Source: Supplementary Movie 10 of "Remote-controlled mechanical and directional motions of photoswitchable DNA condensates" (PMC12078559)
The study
The authors build micrometre-scale, membrane-free condensates from three-branched DNA motifs joined by sticky ends. Azobenzene in the sticky ends makes their binding light-sensitive: UV weakens it and visible light restores it. They test what mechanical actions light can produce. No cells are involved.

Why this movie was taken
It belongs to experiments with light switching confined to part of one condensate. A liquid, photoresponsive condensate (motif Y2x4) carries gel particles of a non-photoresponsive DNA (Y0), attached through a cross-linker DNA. A mirror device directs UV (360–370 nm) and visible light (460–495 nm), alternated by hand at an intermediate frequency, onto a region about half the condensate's size; the region is repositioned as needed. The sample is in buffer between glass plates, at about 36.8 °C if this is the run in the matching figure. Single greyscale panel, apparently phase contrast. The field of view may be moved during filming; immobile nearby condensates serve as references. The printed clock runs from 0.0 to 205.2 s; scale bar 50 µm.

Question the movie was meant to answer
How do the condensate and its attached gel particles behave, in shape and position, under localized alternating UV and visible light?

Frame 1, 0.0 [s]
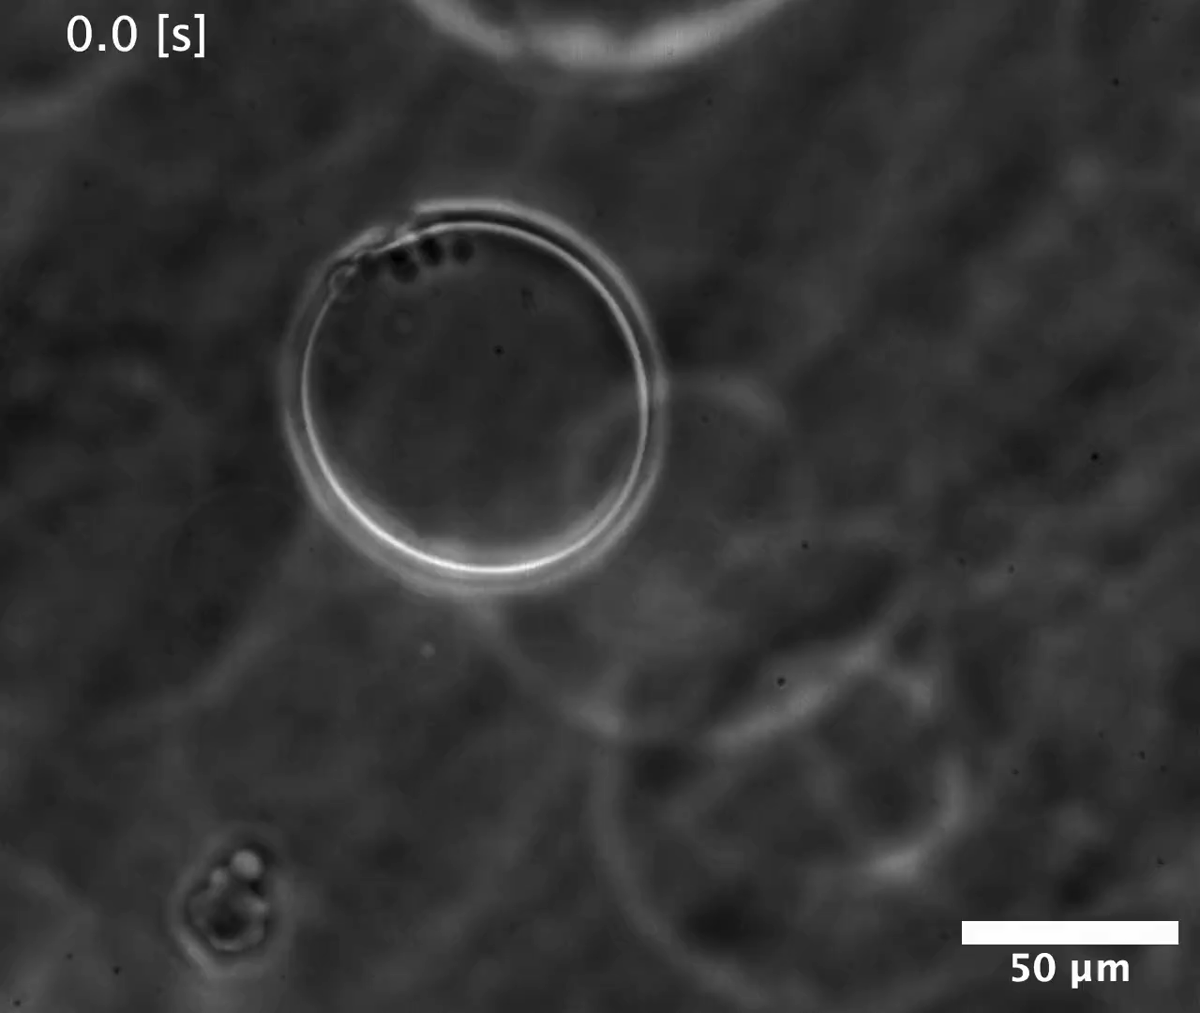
The condensate is a liquid held together only by DNA: three-armed Y2x4 motifs bind and release one another through sticky ends, so the network keeps rearranging, with no membrane around it. Azobenzene in those sticky ends should make the bonds light-sensitive. UV isomerises it towards the cis form, which disturbs base pairing and weakens the network, and visible light returns it to trans and restores binding. The Y0 gel particles lack this switch, so they should stay solid and act as passive cargo, tied to the liquid by the cross-linker DNA. Lighting only about half the condensate tests whether a local, repeated change in cohesion can deform the droplet, drive flow in it or move it and its cargo.

At the start the droplet looks relaxed. It is about 80 µm across with a smooth, nearly circular outline, as expected when interfacial tension has rounded a fluid body and no strong stress is pulling on it. The exception is one stretch of rim, where a row of small dark bodies and an irregular edge probably mark the attached gel particles, which sit together at the interface rather than spreading around it. This cargo makes the droplet asymmetric before any visible response to light. The small lumpy aggregate lying apart from it may serve as a position reference.

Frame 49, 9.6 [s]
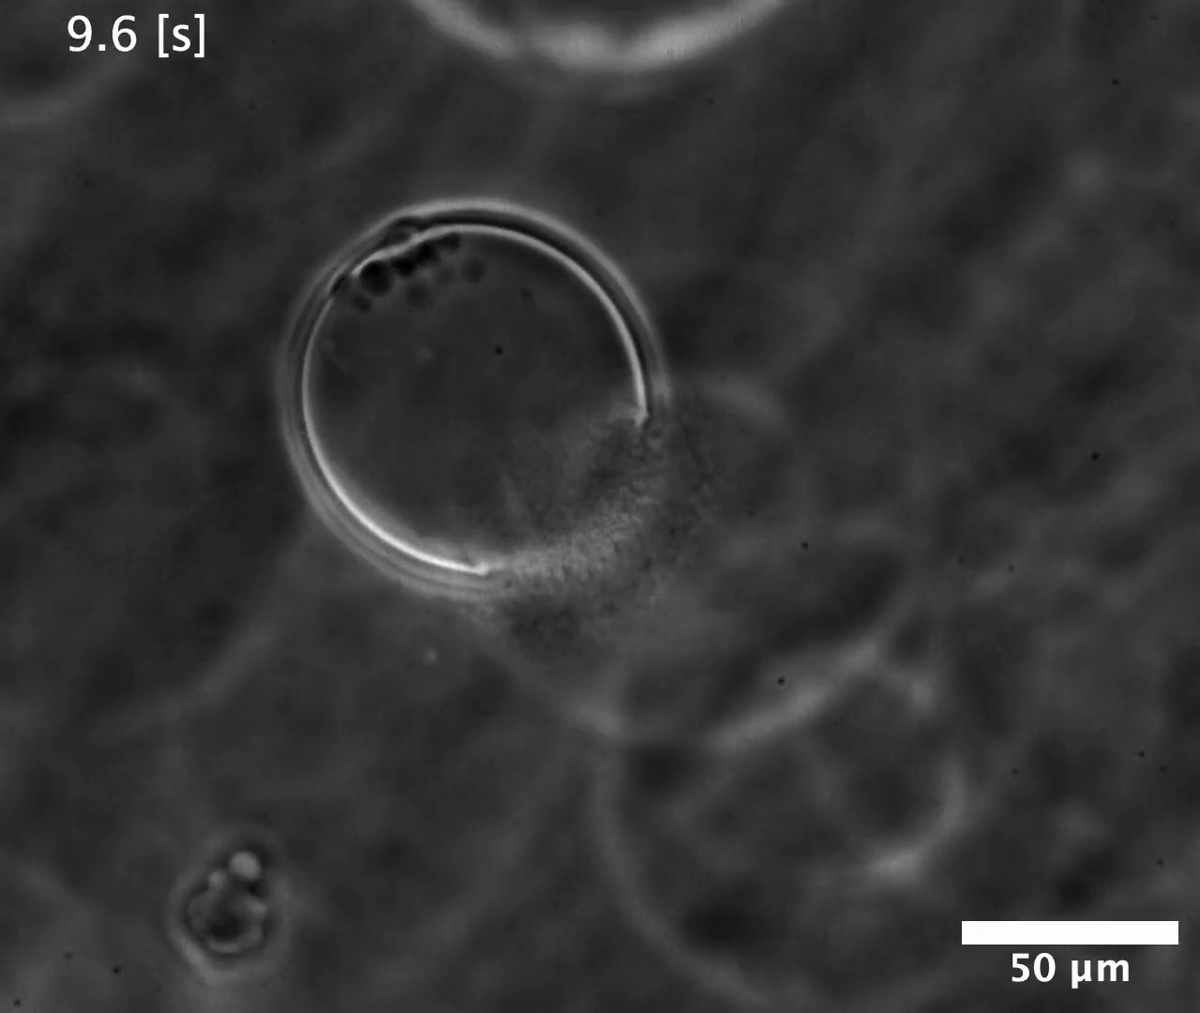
The liquid has gone through one local cycle of dissolving and recondensing. On the side opposite the gel particles, its boundary fades by 1.6 s and is gone by 4.8 s, leaving the droplet open there, while the rest keeps a sharp interface. UV has probably loosened enough sticky ends for Y2x4 motifs to disperse into the buffer; they are unbound, not destroyed.

With the droplet open, its surviving rim shifts a few micrometres toward the cargo side and then largely returns, while the separate aggregate stays put, so this is real motion. Flow or pressure from the dissolving region may drive it.

After a bright exposure, probably visible light, fine granular material fills the gap by 8.0 s. Trans azobenzene has likely let motifs rebind at many sites at once, faster than the grains can fuse, so by 9.6 s the outline is roughly restored but not smooth. The gel particles stay attached and shift slightly against the rim, consistent with non-photoresponsive cargo carried by the liquid's movement.

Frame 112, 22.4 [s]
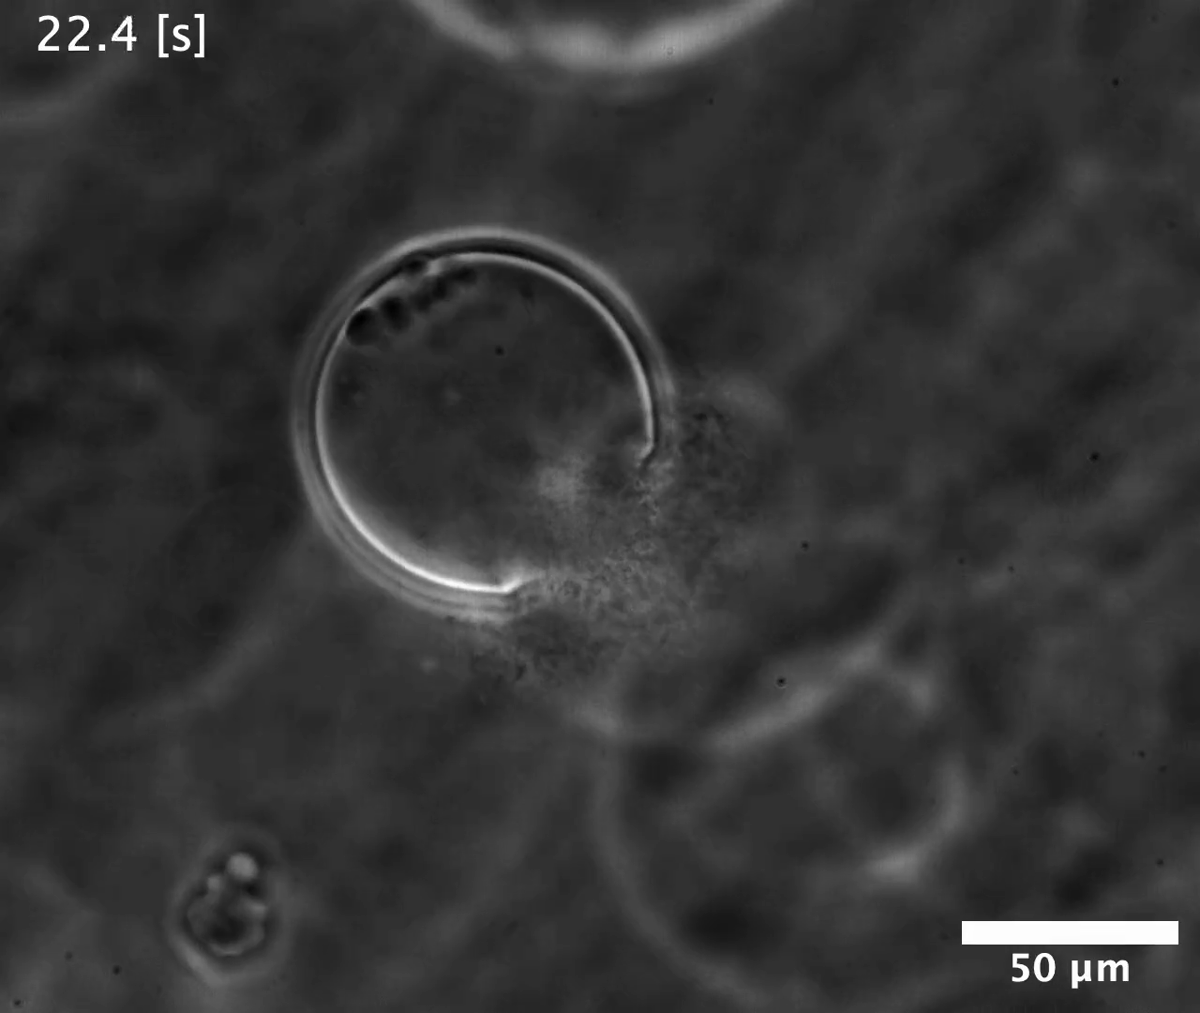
The droplet completes a second dissolve-and-recondense cycle, and this time it ends up displaced toward the switched region. The granular patch persists to 11.6 s, is thinning by 13.6 s and has largely cleared by 16 to 18 s. A faint local glow from about 12.8 to 14.6 s marks the likely UV pulse that loosens the sticky ends. The gap then stays open without that glow, so the cis bonds do not recover by themselves within these seconds, and the intact rim slips about 2 µm back toward the cargo side.

Most of the movement comes with the next bright exposure, probably visible light. The surviving rim is already shifting forward at 20.0 s, and by 22.4 s it lies about 7 µm from its 9.6 s position, while the separate aggregate stays put. The cut ends of the rim, straight while open, now hook inward beside the fresh granular material. Rebinding motifs may form a contracting network that pulls on the intact liquid, though flow from uneven interfacial tension could also contribute.

The gel particles travel with the droplet and line up more closely along the rim, so the cargo is still attached.

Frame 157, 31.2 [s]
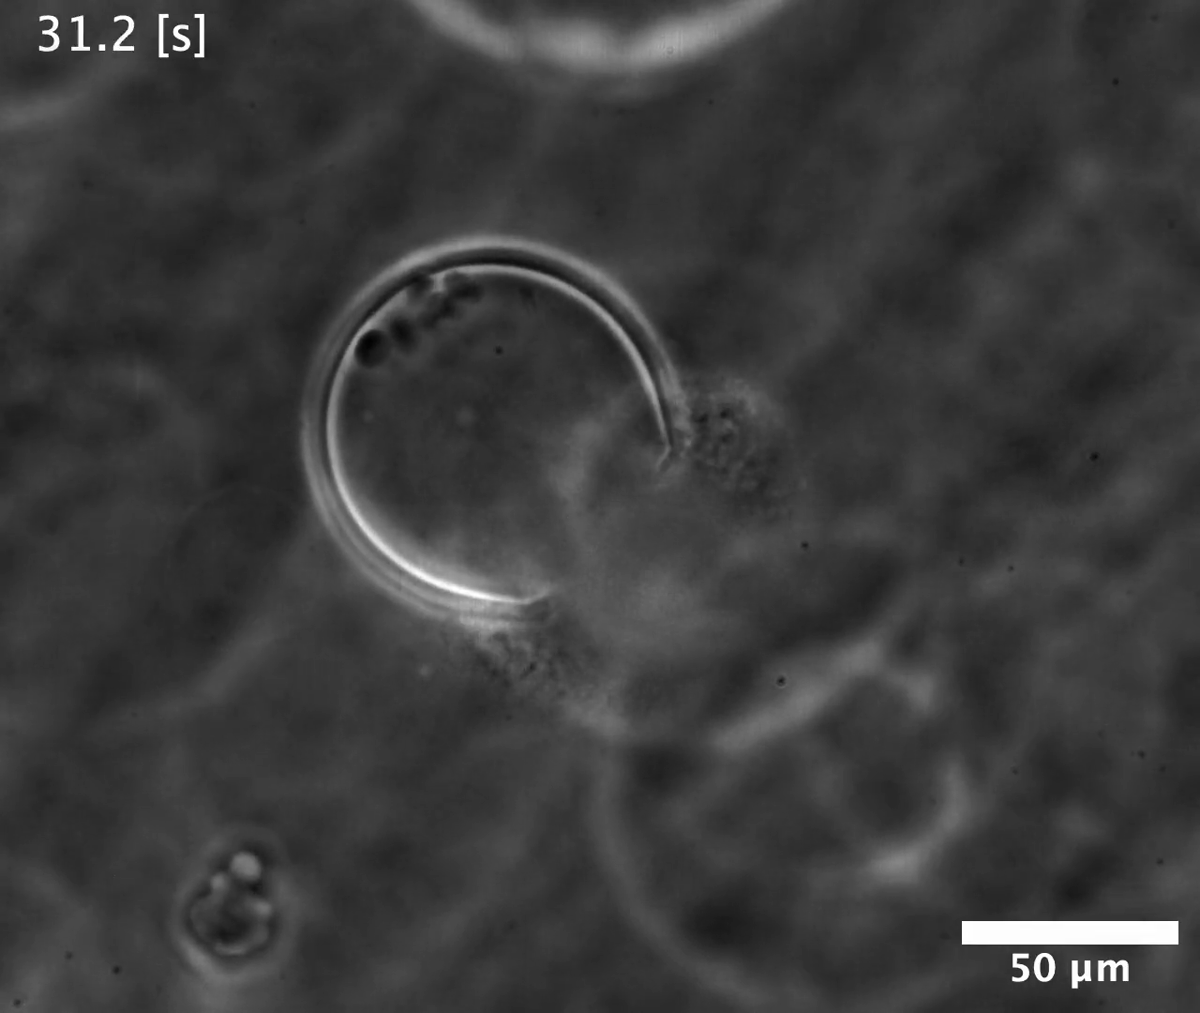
The liquid keeps being drawn toward the switched region while the recondensed network persists, then stops there as that network dissolves again. The surviving rim advances about another 4 µm, nearly all of it before about 27 s. It holds still through 28.0 s and has lost less than half a micrometre by 31.2 s, although the granular patch gives way to smooth haze by 29.6 s, as the faint local glow of a UV pulse (about 28.8 to 30.4 s) appears. Condensation therefore seems to supply the forward motion. The patch has only just opened, and both earlier cycles slipped back while open, so it is too early to say that dissolution undoes none of the gain.

The rim's inward hooks largely straighten by 31.2 s as the patch clears. This supports a pull from the rebinding network, although flow remains possible.

Two granular remnants survive outside the droplet, beside the cut ends. They probably formed from motifs that spread beyond the UV-lit zone, where their sticky ends now stay bound. The gel particles remain attached and travel with the liquid.

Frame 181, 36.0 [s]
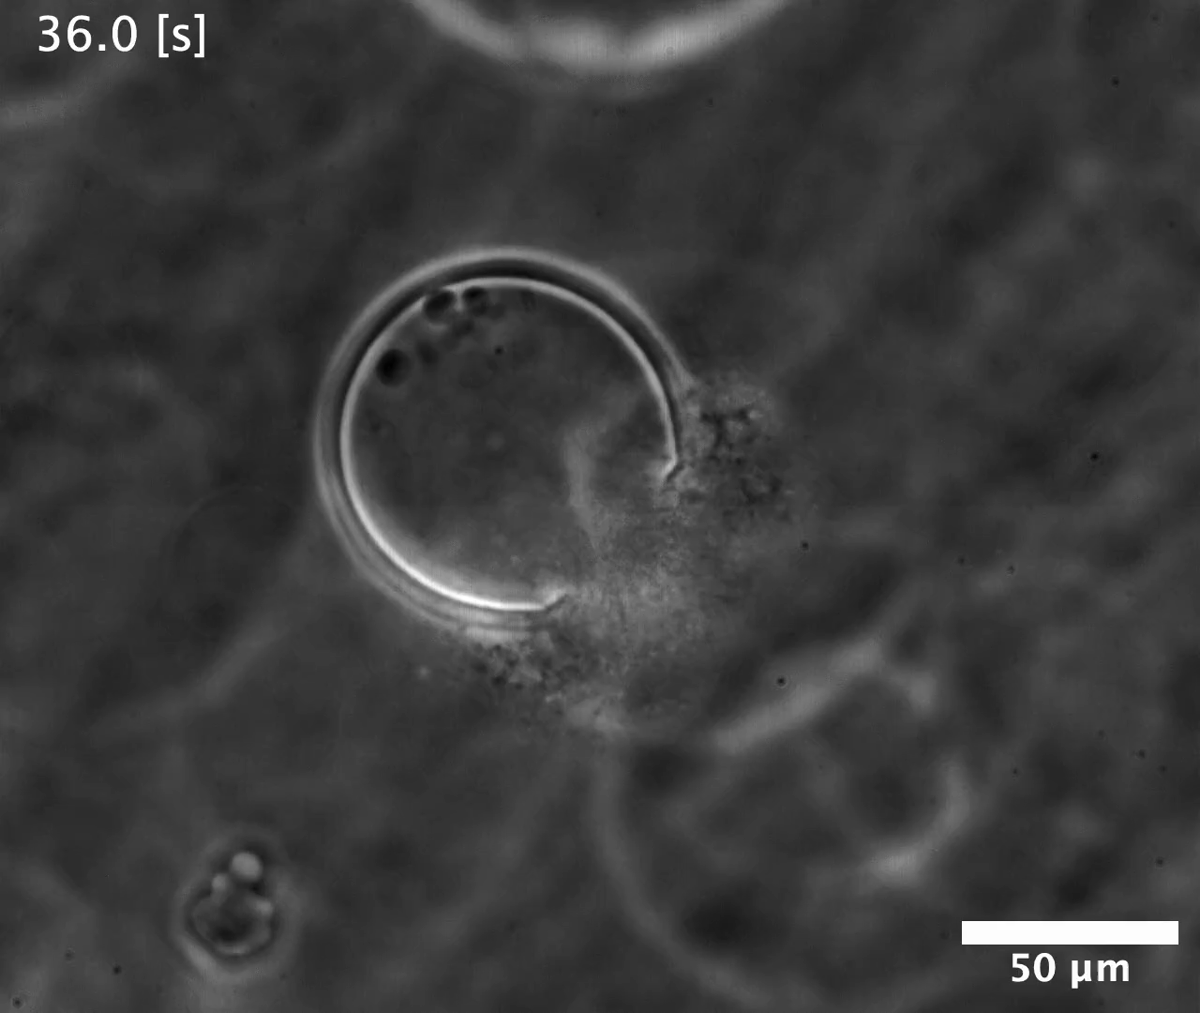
The droplet takes another step toward the switched region, and again it advances only as the liquid recondenses. The likely UV glow ended at about 30.4 s, yet from 31.2 to 33.6 s the open side stays hazy, as expected if the azobenzene remains cis until visible light arrives. In this open state the cut rim ends thin slightly and the intact rim slips about 1 µm back toward the cargo side. With the bright exposure, probably visible light, the rim and cargo are already shifting forward by 34.4 s. By 36.0 s the intact liquid has advanced about 4–5 µm, while the separate aggregate stays put.

A streaky, granular network now spans the gap and meets the older remnants beside the cut ends, which hook inward again. Rebinding of trans sticky ends may contract this network and pull on the liquid, though glare hides the gap during most of the motion, so flow cannot be excluded. The remnants look coarser, perhaps because newly binding motifs add to them.

The gel particles travel with the droplet but change their spacing, as expected of separate solid pieces carried by a deforming liquid.

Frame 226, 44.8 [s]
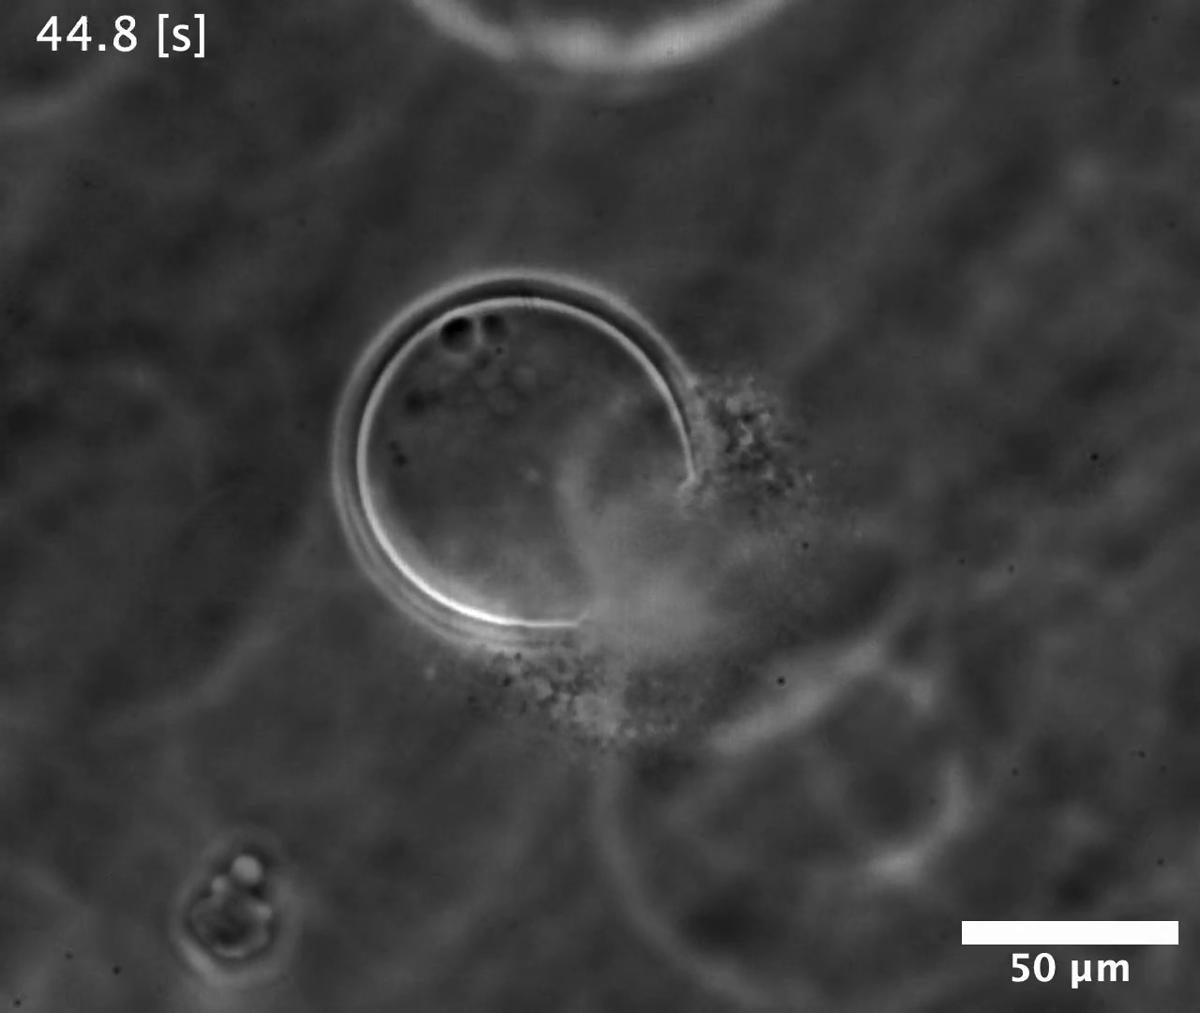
The recondensed network keeps drawing the droplet in, but the pull is spent before the network dissolves. The intact liquid moves about 5–6 µm further toward the switched region, mostly by about 40 s, then nearly stops through 43.6 s although the streaky network still spans the gap and the rim ends stay hooked. Motion now continues in full view after the bright exposure, so glare does not explain it. The slowdown fits a rebinding network that contracts and then relaxes, or a flow that dies away as binding finishes.

By 44.8 s the patch is smooth haze again and the hooks have largely straightened, because UV has probably weakened the sticky ends: a faint local glow appears at about 43.6 s, just before the change. The droplet shows no clear recoil in this first second, but earlier slips came mainly later in the open phase. The remnants outside the cut ends persist and coarsen, consistent with bonds surviving beyond the UV zone.

The gel particles are carried along. One blurs and sits farther inside the rim, so it has probably shifted in depth on the curved surface.

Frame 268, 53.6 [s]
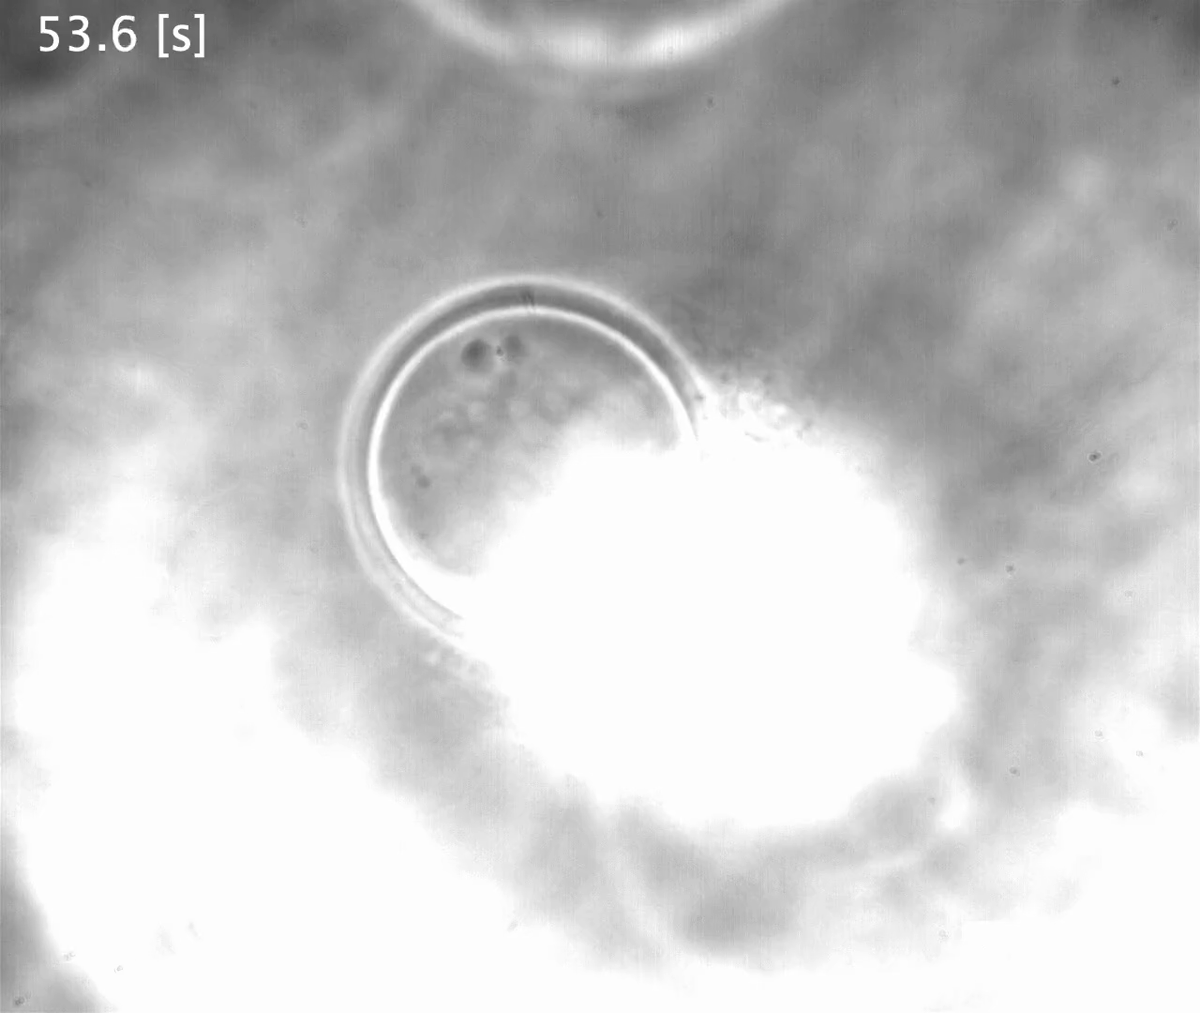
The droplet drifts back while open, then recondensation more than recovers the loss. The likely UV glow ends by about 45.4 s, but the switched side stays dissolved. Between 44.8 and 48.0 s the gap widens, the cut ends straighten and thin, and the intact rim retreats about 2–3 µm toward the cargo side while the separate aggregate stays put. Most of this recoil happens after UV, so it belongs to the open state rather than to UV itself. Weakened bonds may no longer resist interfacial tension, or material dispersing from the gap may push the liquid back.

With bright exposure, probably visible light, the rim reverses by 50.4 s. By 52.0 s it has passed its 44.8 s position, a streaky network fills the gap and the cut ends hook inward, as expected if rebinding sticky ends pull on the liquid. A second bright exposure, covering a smaller patch, hides the gap at 53.6 s.

The gel particles advance about 6–8 µm, against roughly 3 µm for the rim, so flow along or inside the liquid probably carries them inward from the rim.

